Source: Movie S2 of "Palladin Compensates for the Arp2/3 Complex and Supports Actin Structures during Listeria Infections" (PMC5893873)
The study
The authors use Listeria, which takes over its host cell's actin, to ask what palladin does in actin structures. These structures include actin clouds around bacteria, comet tails behind moving bacteria, and listeriopods, the protrusions formed when bacteria push into the host plasma membrane.

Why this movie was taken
It is part of the basic description of where palladin is found relative to actin in living infected cells. Ptk2 (Potorous tridactylus kidney epithelial) cells were cotransfected with GFP-palladin (green) and mKate-LifeAct (red, shows F-actin), infected with wild-type Listeria and imaged from 8 h postinfection by fluorescence microscopy. The bacteria carry no label of their own. It is a cropped part of Movie S1. Three panels show the same field: GFP-palladin (left), mKate-LifeAct (middle), merge (right). White arrowheads mark the bacterially induced actin structures the authors follow. The clock (min:s) runs from 00:00 to 05:01 over 16 frames, about 20 s apart if evenly spaced. Scale bar 5 µm.

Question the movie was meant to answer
How does the palladin signal compare with the actin signal at the marked structures over time?

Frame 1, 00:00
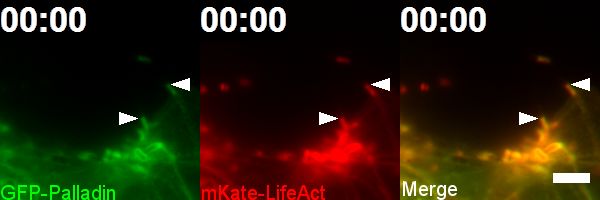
These Ptk2 epithelial cells are having their actin machinery hijacked by *Listeria*. From other work, the bacterial surface protein ActA recruits Arp2/3 and Ena/VASP, so host actin first polymerises as a cloud around the bacterium and then as a comet tail that pushes it forward. A bacterium driven into the plasma membrane raises a listeriopod, which can carry it into a neighbouring cell. Palladin normally binds and crosslinks F-actin, decorates stress fibres and also binds VASP. The experiment asks whether it joins these bacterial structures along with the actin that LifeAct reports.

Eight hours into infection, actin assembly is already well established. F-actin is densest in a cluster at the cell margin, where palladin outlines elongated loops, probably shells around unlabelled bacteria. Both marked structures are short rods containing palladin and F-actin: one juts from the cluster beyond the margin, and the other lies farther out, along a thin fibre-like extension. They are probably tails or listeriopods, though a single frame cannot show movement. The match is not universal, since a few F-actin spots beyond the margin carry little detectable palladin. Palladin also labels faint fibres in the cell body, consistent with its normal role there.

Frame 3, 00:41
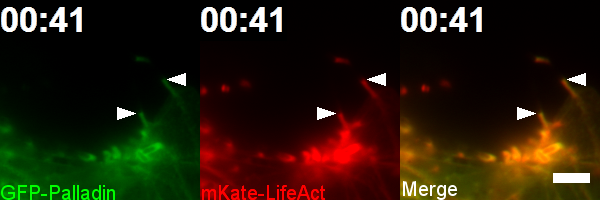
Actin assembly is pushing both marked structures outward, which supports reading them as comet tails or listeriopods. Each tip advances about 0.7-0.9 µm in 41 s, or 1.1-1.3 µm/min, in two similar steps. The outer structure lengthens clearly, from about 1.8 to 2.7 µm, so its actin is being added faster than it is lost. The inner one lengthens less and draws away from the actin-rich base.

Palladin fills the newly extended lengths along with F-actin, so it must join new filaments within about one 20 s frame interval. This sampling cannot show which protein arrives first.

Actin is also being lost elsewhere. A fibre running from the brightest loop into the cell body, perhaps an old comet tail or a stress fibre, fades in both signals. Palladin falls there by about half, beyond a small cell-wide dip, while F-actin falls by only about a quarter. A nearby fibre holds steady, so defocus is unlikely. Palladin probably leaves this fibre ahead of its filaments. A short arm beside the inner structure likewise keeps its F-actin as its palladin weakens.

The larger palladin-outlined loops stay in place, consistent with actin shells around bacteria that are not moving. One smaller loop along the margin brightens at one end, perhaps as its shell tilts. The F-actin spots beyond the margin neither advance nor gain palladin.

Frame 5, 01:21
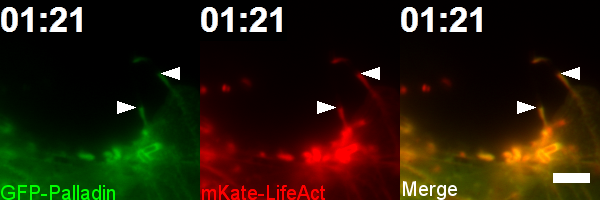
Actin assembly keeps driving both marked structures outward at a steady pace: the outer tip advances about 0.9 µm in 40 s and the inner about 0.7 µm, each in two similar steps, still 1.1-1.3 µm/min. The outer tail now tapers back into the thin fibre-like extension. The inner one is broad near its tip and narrows toward the cluster, as expected if filaments form just behind the bacterium and are lost with age, or if a listeriopod stalk is stretching. Palladin keeps pace with F-actin along both, so its recruitment continues throughout growth.

The short F-actin arm beside the inner structure has also lengthened, to about 2 µm, while its palladin has become faint, so actin here can extend with little palladin. The fading fibre behind the brightest loop keeps losing both proteins.

The unmarked rod farther out, which also carries both proteins, bends into an arc as one end advances. It is probably another actin-propelled bacterium, on a curving path.

The small marginal loop has become a filled rod in both signals, which favours reorientation of the bacterium or its actin shell over palladin redistributing alone. The larger loops and the palladin-poor F-actin spots stay put.

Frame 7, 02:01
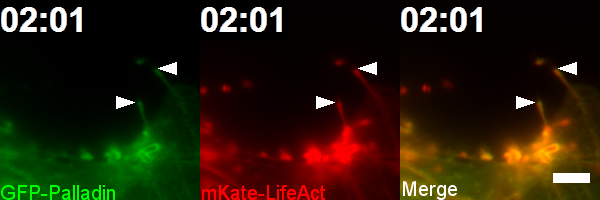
Both marked structures are still elongating by actin assembly, at about 1.1-1.2 µm/min. The outer tip advances about 0.8 µm in two similar steps, while the inner one, covering a similar distance, moves less in the first 20 s than in the second. The inner structure stays joined to the marginal cluster by a thinning stalk, which suits either a stretched listeriopod or a tail losing its older filaments. Palladin again fills each new length along with F-actin, and both are strongest toward the tip.

The unmarked rod farther out shortens from an arc to a comma and then a compact spot, losing its trailing arm in both signals while its leading end barely moves. Its tail may be disassembling, with palladin leaving as filaments are lost, or the bacterium may be turning out of the focal plane. This weakens my reading of steady travel along a curved path.

The short F-actin arm on the other side of the cluster extends by a further 0.5 µm, still with much weaker palladin than the marked structures, so the palladin-to-actin ratio differs even between growing structures.

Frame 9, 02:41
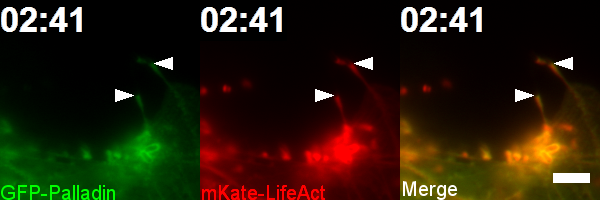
Both marked structures are still being lengthened by actin assembly. Their tips advance roughly 0.7-0.9 µm in 40 s, a little over 1 µm/min, and the inner one slows somewhat in the second step. Palladin again extends with F-actin along each structure, so it is still joining as filaments are added. The inner structure stays tethered to the cluster by its thin stalk.

The unmarked spot ahead of the outer tip regains an arm in both signals, almost bridging the shrinking gap. This weakens my idea that its tail was simply disassembling: a turn through the focal plane or renewed assembly fits better.

The palladin-poor F-actin arm swings through a wide angle about its base while lengthening only slightly, as a flexible protrusion or anchored tail might.

A neighbouring shell group in the margin shrinks from a broad mass to small, separate units in both signals, while diffuse signal grows beside the main cluster. Some shells are probably dismantling, or bacteria are shifting out of focus. The isolated F-actin spots remain palladin-poor.

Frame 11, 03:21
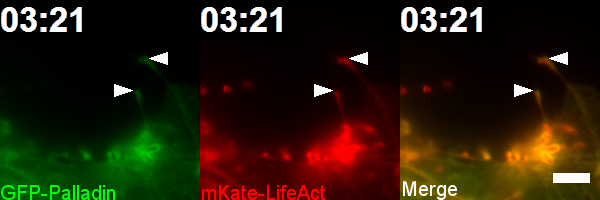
Actin assembly keeps pushing both marked structures outward without a pause. Over 40 s the outer tip advances about 1 µm, in two similar steps. The inner tip covers about 0.7 µm, slightly more in the second step. Palladin stays with F-actin in the broad, advancing heads while the shafts behind narrow and dim in both signals. Palladin probably leaves as older filaments are lost, although a stretched listeriopod stalk would also thin.

The outer head has now closed on the unmarked spot ahead, and the two overlap in a small fork. Because the spot's far end barely moves, the gap closes mainly through the marked structure's advance. The frames cannot show whether they touch or lie at different depths.

Beside the cluster, a small palladin-poor F-actin streak turns from upright to nearly horizontal and shifts outward, perhaps as a bacterium's actin reorients. The neighbouring arm has stopped its wide swing, and the palladin-outlined shells persist in place.

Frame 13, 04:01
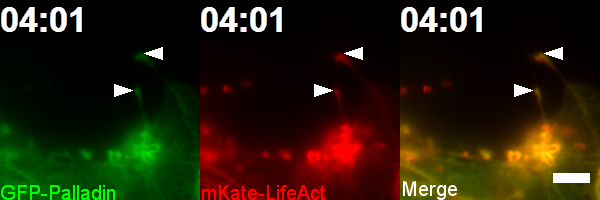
Actin assembly is still driving the outer structure forward, but the inner one has stalled. The outer head advances about 0.6-0.9 µm in two similar steps, carrying palladin and F-actin with it. The inner tip gains at most 0.3 µm in the first 20 s and nothing in the second. Its head bends slightly on the thin stalk, yet keeps both proteins, so palladin does not need forward movement to stay on this actin. Membrane tension on a stretched listeriopod, or assembly merely balancing loss, could cause the pause, as could movement along the viewing axis.

The fork at the outer tip has closed into a compact wedge, and its far end now moves outward too. The marked head and the unmarked spot are therefore probably linked or travelling together, rather than just overlapping at different depths.

In the cell body, a streak rich in both proteins slides along the edge of view, its leading end covering about 1.5 µm in the first 20 s. It is probably the side of a passing comet tail.

The palladin-poor F-actin arm beside the cluster fades and blurs progressively, probably through disassembly or by leaving focus. The marginal shells keep their palladin outlines, while the isolated F-actin spots stay palladin-poor.

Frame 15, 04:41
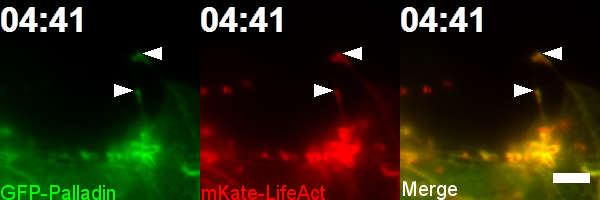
A bacterium now appears to be moving quickly through the cell body on an actin comet tail rich in both palladin and F-actin. About 1.5 µm of tail comes into sight in the first 20 s, beside the fading edge streak, from either the same bacterium turning back or a second one. Its front then advances another 1.3 µm or so, curving toward the margin. At about 4 µm/min it far outpaces the marked structures, so palladin evidently keeps up with fast assembly too. The faster travel may reflect free cytoplasm, without a membrane to push against.

The outer marked tip slows, gaining only about 0.4 µm in total, and the inner one stays stalled, its head flexing on the stalk. Both keep palladin and F-actin, again separating palladin's retention from advance. The palladin signal brightens slightly across the whole cell without a matching F-actin change, so its rise in the cluster need not mean recruitment.

The palladin-poor F-actin arm beside the cluster reappears as a distinct streak, so my suggestion of disassembly weakens in favour of focus changes or renewed assembly. Palladin still outlines the larger shells.

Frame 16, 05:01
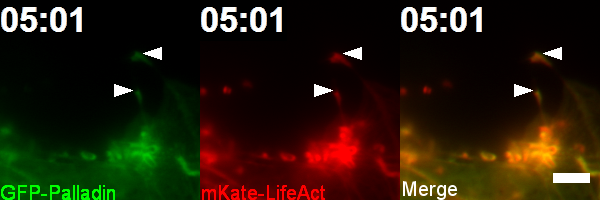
Actin assembly is still propelling the bacterium in the cell body, whose palladin-rich comet tail gains about 1.4 µm toward the margin in 20 s. At about 4 µm/min, its pace is essentially unchanged. The tail's older bend stays where it was while new length appears ahead, as expected when filaments are left nearly stationary and the bacterium moves off them. Palladin and F-actin fill both the new and the older stretch, so palladin joins within one frame interval and remains for at least another.

Both marked tips have now stalled but keep the two signals. Palladin looks weaker on them, but it drops by the same quarter at bright and dim places across the whole cell while F-actin holds steady, so a change in imaging explains this better than loss from the tips. The small marginal shell beside the cluster, a filled rod earlier, opens again into a palladin-outlined loop, probably as it tilts back into the focal plane.

Through the movie, palladin has tracked F-actin at the marked structures during both growth and pause, while isolated F-actin spots remained palladin-poor.

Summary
*Listeria* makes host actin polymerise at its surface; from other work, ActA and Arp2/3 drive this (PMC3728924). The growing filaments form shells, tails or membrane protrusions. At 00:00, palladin and F-actin already share both marked structures and a dense marginal cluster, where palladin outlines elongated loops, probably shells around unlabelled bacteria. Over the first minute or so, a fibre running from one loop into the cell body dissolves, losing palladin faster than F-actin. Until about 03:21, both marked structures extend steadily at about 1.1-1.3 µm/min, palladin filling each new length with F-actin while the shafts behind thin and dim. The inner one has stalled by about 03:41, still tethered by a thin stalk. The outer one meets an unmarked rod from about 03:21, slows by 04:41 and has stalled by 05:01. In all, the outer tip travels 5-6 µm and the inner about 4 µm. From about 04:20, a palladin-rich comet tail enters through the cell body at about 4 µm/min. The marked structures are probably listeriopods or tails, but no membrane or bacterial marker distinguishes these.

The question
Palladin colocalises with F-actin at both marked structures throughout: as they lengthen (00:00 to 03:21), where their shafts thin, and after they stall. At the inner head the palladin-to-LifeAct ratio drifts only modestly (about 0.65-0.95), with no lasting loss after the stall. Palladin therefore joins and remains with this bacterially induced actin, and its retention does not require advance. The movie answers clearly for presence at these structures, but only partly overall. At 20 s spacing it cannot show whether palladin arrives before, with or after actin. The palladin signal also rises by about a fifth from 03:41 to 04:41, then drops by a quarter at 05:01, uniformly across the cell, so raw brightness changes there are not recruitment or loss. It does not test whether palladin is needed. Bright LifeAct signal obscures detail in the cluster, and a free-GFP control is not shown. Palladin-poor F-actin spots suggest that the match is not simple bleed-through.

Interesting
First, some F-actin carries little palladin. The isolated spots beyond the margin have about a tenth of the palladin, relative to F-actin, of the unmarked rod; they may belong to a neighbour expressing little GFP-palladin. An arm beside the cluster loses more than half its palladin relative to F-actin by about 01:00, yet keeps growing until about 02:40. Growth may therefore not need abundant palladin. I am confident of the difference, not its cause. Antibody staining of endogenous palladin, with VASP and membrane markers, would test this.

Second, the cell-body tail moves about three times faster than the marked structures and curves while its older bend stays put (04:41 to 05:01). Membrane load may slow the marked ones. I am moderately sure of the speed difference, but it rests on one late tail. Tracking many labelled bacteria with a membrane marker would test it.

Third, palladin may leave dying actin early. On the dissolving fibre it falls by about half in 41 s while F-actin falls by about a quarter, along its whole visible length, and a nearby fibre does not fade. Palladin may unbind before filaments depolymerise, but this is one fibre of uncertain identity, so confidence is moderate. Photobleaching recovery of palladin and actin on ageing tails would test it. By contrast, the palladin-rich edge at the inner tip in some merges matches a constant offset of about 0.13 µm between the channels, so it is not evidence that palladin leads.

